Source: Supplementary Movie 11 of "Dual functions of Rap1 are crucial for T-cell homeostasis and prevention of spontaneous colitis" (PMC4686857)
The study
The authors delete the small GTPase Rap1 (Rap1a and Rap1b) in mouse T cells and test how its GDP- and GTP-bound forms affect adhesion under flow, the cell surface, ERM (ezrin, radixin, moesin) proteins, and homing to lymph nodes and colon.

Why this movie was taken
It is the control of a pair. It shows a Rap1-/- CD4+ effector/memory T cell (TEM); the companion movie shows such cells expressing phosphomimetic ezrin (T567E). According to the text, the cells came from lymph nodes of mice with colitis and were transduced with lentivirus while cultured under TH17-polarizing conditions; the control received control lentivirus. Single panel, one cell, greyscale, apparently transmitted light; no fluorescent marker is stated. Whether chemokine was present is not stated for this movie. The printed clock runs from 0 to about 235 s over 30 frames, about 8 s apart. Scale bar 10 µm.

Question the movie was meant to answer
How do the outline and surface of a control Rap1-/- TEM cell behave over about 4 min?

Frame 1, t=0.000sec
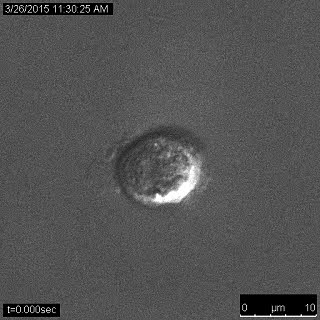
The system is a single CD4+ effector/memory T cell, and the part that matters is its surface: plasma membrane, the thin actomyosin cortex beneath it, and the ERM proteins that can pin the two together. In lymphocytes generally, phosphorylated ERM proteins open up and bridge membrane proteins to actin, supporting microvilli and a stiff, rounded cortex; local dephosphorylation loosens that link and lets the cell spread, ruffle or bleb. Rap1-GTP is best known for activating integrins such as LFA-1. This cell lacks both Rap1 isoforms but keeps its own ezrin, so it gives the baseline against which phosphomimetic ezrin, which mimics the phosphorylated, linking form, can be judged.

At the start the cell is compact and nearly round, about 11 by 10 µm, with no leading lamellipod or trailing uropod, so it is not visibly polarized. Its margin is not perfectly smooth: faint, thin projections or membrane folds extend about a micrometre beyond the body on several sides, and the cell has a finely granular texture. These could be microvilli, small ruffles or a thin spread edge at the substrate; one frame cannot separate them. The strong light-and-shadow rim comes from the relief optics and does not mark a protein-rich pole. ERM phosphorylation is not reported here.

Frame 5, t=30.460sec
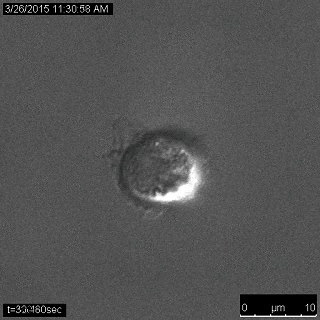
The T cell is extending and remodelling thin membrane sheets while its body stays put, so the activity is in the peripheral membrane rather than in migration. By about 16 s an angular, veil-like sheet reaches roughly 3 µm beyond one flank. Over the next 15 s its edge becomes fainter and more irregular, with small projections beside it, and a second, smaller fold appears from about 24 s more than a quarter-turn around the cell.

Broad, angular sheets that change within 8 s favour lamellipodia or ruffles over microvilli for these larger protrusions, and they lack the smooth, domed outline of blebs. Such sheets are usually pushed out by Rac- and Arp2/3-driven actin assembly, so that is probably the engine here. Loose ERM anchorage could make the membrane easier to push out, but this movie alone cannot test that. Sheets at separate sites, with a still-rounded body, suggest that no single front has become dominant. Losing Rap1 has evidently not abolished protrusion.

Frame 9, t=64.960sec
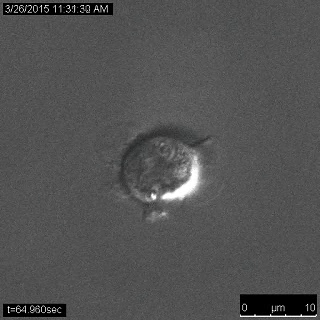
The T cell is redistributing its protrusions around the perimeter: as the first veil wanes, a new sheet spreads from the opposite flank. The old veil still shows a small fold at about 49 s, then shrinks to faint remnants. From about 57 s a very thin, arc-edged sheet reaches roughly 3 µm beyond the other side, and a spike about as long sharpens beside it by 65 s. The spike is probably a raised fold or the sheet's edge, though a filopodium is possible. The arc's low relief favours a flat lamella over a bleb.

The smaller fold seen since 24 s has persisted and become more prominent, so protrusions differ in lifetime. Local actin assembly and retraction, perhaps competing for shared Rac activators or actin, could produce this shifting pattern. The rounded body barely moves, so protrusion is still not converted into polarity or migration. A ring-like feature now on the body could be a vesicle or a closing ruffle; a slight focus change could also reveal it.

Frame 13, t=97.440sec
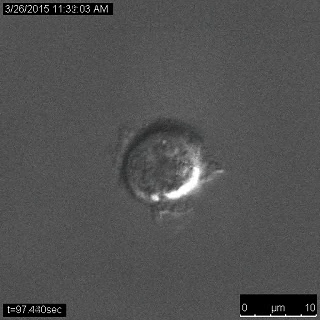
The T cell now protrudes from several flanks at once, and its sheets turn over through ruffling and retraction without one becoming dominant. The first veil's flank becomes active again: pointed folds about 3 µm long appear by 73 to 81 s, give way to a rounded sheet by 89 s, and leave only a narrow veil by 97 s. This suggests a quieted site can soon restart actin assembly.

The spike seen at 65 s bends, becomes a short upright fold and is gone by 89 s, which favours a flexible ruffle over a stiff filopodium. Beside it the thin arc-edged sheet turns ragged by 81 s, draws in by 89 s, and leaves a separate spike in its place by 97 s, so this second spike is probably the folded remnant of a sheet. The persistent fold meanwhile broadens into a thin sheet about 5 µm wide with a ridge across it, probably a ruffle within a lamella.

The body stays compact and in place, so protrusion and retraction roughly balance around the cell. The ring-like feature fades to faint arcs after 65 s; its identity stays open.

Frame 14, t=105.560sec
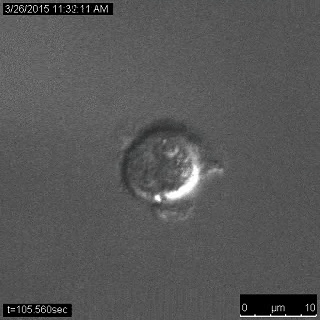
The T cell keeps reshaping the protrusions it already has, without starting a new dominant front. The long-lived sheet that grew from the early fold changes from a straight-ridged, angular edge to a rounded lobe about 5 to 6 µm wide and 2 to 3 µm deep. Its outline is now more bleb-like, but its low relief, uneven edge and origin in a ridged sheet still favour a lamella, with the ridge probably flattening or merging into the margin as actin turns over.

On the neighbouring flank, the straight spike keeps its reach of about 3 µm but becomes broader and kinked. As with the earlier spike, this fits a flexible fold seen edge-on better than a rigid filopodium. The first veil meanwhile shrinks to a small nub.

A crescent about 1 to 2 µm across now stands out on the body where the ring-like feature had been, so the two may be one lasting structure whose shape or focus has changed. It could be a dorsal ruffle, macropinocytic cup or vesicle, or organelles beside the nucleus. The body remains compact and in place.

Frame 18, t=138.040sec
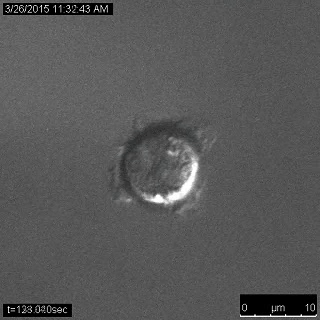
The T cell now spreads its protrusive activity around most of its perimeter, replacing two prominent protrusions with several thinner folds. The kinked spike shortens by about 114 s and is gone by 122 s, so it was retracted or folded back within about 16 s. The long-lived lobe flattens, becomes angular and shifts about 2 µm sideways along the margin, leaving a narrow, curved fold by 138 s. Such sideways travel fits actin assembly advancing at one end of a sheet while the other retracts. Travel alone does not exclude a bleb, since blebs can also move around a cell as membrane peels off the cortex ahead of them; the thin, ragged edge is the better argument for a ruffle.

On the opposite flank, a nub at 122 s becomes a pointed fold by 130 s and joins a fringed veil reaching 2 to 3 µm by 138 s; another thin sheet emerges beyond the former spike site. Rac activity is probably shifting among many cortical sites, still without a stable front.

The body crescent persists but changes shape, making a momentary focus artefact less likely without settling its identity. The body stays in place but is rounding up, from about 11.2 by 9.7 µm in the first minute to 10.7 by 10.3 µm, possibly through more even cortical tension or a slight roll of the cell.

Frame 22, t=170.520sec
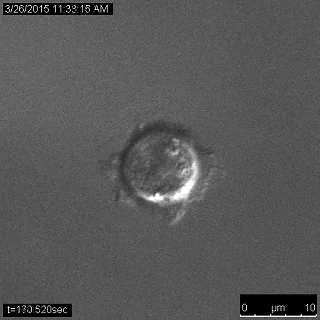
The T cell keeps protruding on several flanks and now drives its largest outgrowth from the site that has been active longest, still without polarizing. The curved fold left by the long-lived lobe does not switch off: it lengthens along the margin at 146 s, splits into two by 154 s and forms a ragged fan by 162 s. By 170 s one part has become a pointed tongue about 3 µm long, sliding back toward where the fold began, while the other has moved the opposite way and become a separate veil of similar reach. One protrusive site has thus divided into two that move apart, as could happen if actin assembly continues at both ends of a sheet while its middle retracts.

Elsewhere turnover is faster. The thin sheet beyond the former spike site peaks at 138 to 154 s and largely withdraws. On the opposite flank, a straight-edged veil broadens to about 2.5 µm at 154 s, then breaks into smaller folds. Assembly probably stalls unevenly along such sheets; weak substrate adhesion could contribute, but adhesion is not measured here.

The body is now almost circular, about 10.5 µm across at 146 to 162 s. The body crescent becomes almost ring-like at 146 s, then reopens without a visible vesicle departing, so it gives no clear evidence of macropinocytic closure.

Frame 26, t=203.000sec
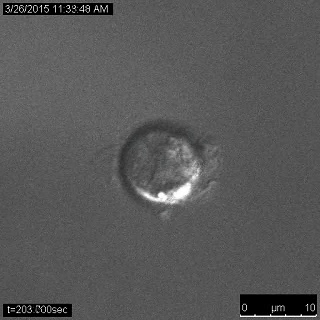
The T cell is concentrating its protrusions on one flank, the first hint of a protrusive bias, though not yet a polarized shape. On the opposite flank the veils and folds thin from 178 s and only a faint fringe remains by 203 s; a short spike between the two flanks peaks at 178 s and is gone by 195 s. On the favoured flank, a pointed fold at 178 s gives way to curved upright ridges by 195 s, then to a broad, ridged sheet reaching about 3 µm. The earlier tongue, the last form of the long-lived fold, slides about 1 µm farther along the margin and shrinks to a faint patch by 203 s, close to where that fold first arose.

Rac and actin assembly are probably being drawn to one sector, perhaps by local feedback or competition for shared components, but half a minute cannot show whether this is stable. The body becomes slightly oval again, and beside the sheet its margin turns ragged and bulges slightly. The crescent breaks up into coarse granular texture; this could be a changing dorsal ruffle, or organelles packed beside the nucleus that shift or come into focus. A groove that sharpens across the body could be a surface fold or a nuclear edge.

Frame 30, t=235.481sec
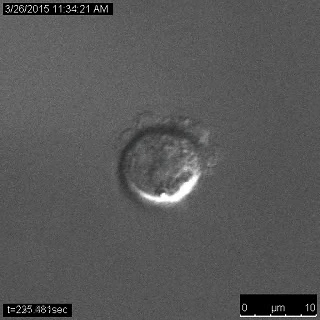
The T cell loses the protrusive bias suggested at 203 s, as activity moves from the favoured flank around to the neighbouring one. The broad sheet splits into two lobes by 211 s, folds into narrow ridges by 219 s and leaves only small patches by 235 s. Small folds flare on the opposite flank at 219 s and vanish by 227 s. A spike nearly 2 µm long grows on the neighbouring flank and, within 8 s, gives way to a lobed veil of similar reach along a wide arc. That again fits a flexible fold within a ruffle, although a filopodium replaced by the veil is possible.

Actin assembly probably spreads laterally or restarts there as older sheets retract. The body margin smooths again, so the earlier bulge did not become a leading front.

Over about 4 min, this Rap1-/- control stays round and in place while continually extending and retracting ruffles. Rap1 is therefore not required for this activity, but any ERM contribution needs the phosphomimetic comparison.

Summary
This Rap1-/- effector/memory T cell continually builds and retracts thin membrane sheets around a compact body that neither polarizes nor migrates. Rac- and Arp2/3-driven actin assembly probably pushes the sheets out, and ERM proteins, by tying membrane to cortex, may limit where they form; neither is labelled here. In other T cells, active Rac1 gives multiple lamellae without a uropod, and phosphomimetic moesin can restore polarity [PMC2928276].

The cell starts slightly oval with only short projections (0 s). A veil about 3 µm long extends by 16 s, then wanes as a thin sheet and spike emerge on the opposite flank (57 to 65 s). Several flanks ruffle together by 73 to 97 s. The fold first seen at 24 s grows into a lobe by 105 s, shifts sideways, splits at about 154 s, and becomes a pointed tongue and a separate veil by 170 s, while the body rounds up. Activity concentrates on one flank by 203 s, but that bias dissolves and a lobed veil rises on the neighbouring flank by 235 s. Protrusion thus persists without a lasting front.

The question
The control cell keeps a near-round body, about 11 by 10 µm and almost circular at 146 to 162 s, while its outline changes constantly: veils, folds and spikes usually reaching 2 to 3 µm appear, bend, split and retract within about 8 to 30 s, though one site stays active for almost 3 min. They arise on every flank and look more like ruffles or lamellae than the domed blebs in the study's Rap1-knockdown movie, although the T567E companion's title calls the behaviour blebbing. The frames at 16, 65, 105, 170, 203 and 235 s show this best.

The movie answers the descriptive question clearly for this one cell. In the companion, a T567E cell keeps a smooth, round outline with only a few brief projections: protrusions 1 to 3 µm out occupy about 3% of its perimeter on average, against about 39% here. That fits linking ezrin restraining the surface, and T567E is known to raise lymphocyte membrane tension [PMC7073024]. With one cell each and no Rap1-sufficient TEM cell, it cannot show whether Rap1 loss increased the ruffling.

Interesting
First, protrusive activity relocates around the perimeter, and a quieted flank can restart (73 to 81 s). Sites may compete for Rac activators or actin, or a cortical wave may travel between them. The relocation is clear; its cause is a guess. Imaging F-actin with a WAVE-complex or Rac reporter, at intervals of 1 s or less, would distinguish these.

Second, one site outlasts the others (24 to about 203 s), drifting along the margin, splitting, and sliding back toward its origin. A local substrate contact or cortical landmark could sustain it. Its persistence is fairly sure, the explanation weak. Interference reflection or TIRF imaging, with centrosome and phospho-ERM markers, would test it.

Third, a ring-like feature at 65 s is followed in the same place by a crescent that becomes almost ring-like at 146 s, reopens and breaks up by 203 s. A dorsal ruffle, a macropinocytic cup and organelles beside the nucleus all remain possible, because focus may contribute. Fluorescent dextran uptake with fast three-dimensional membrane imaging would show whether it internalizes fluid.

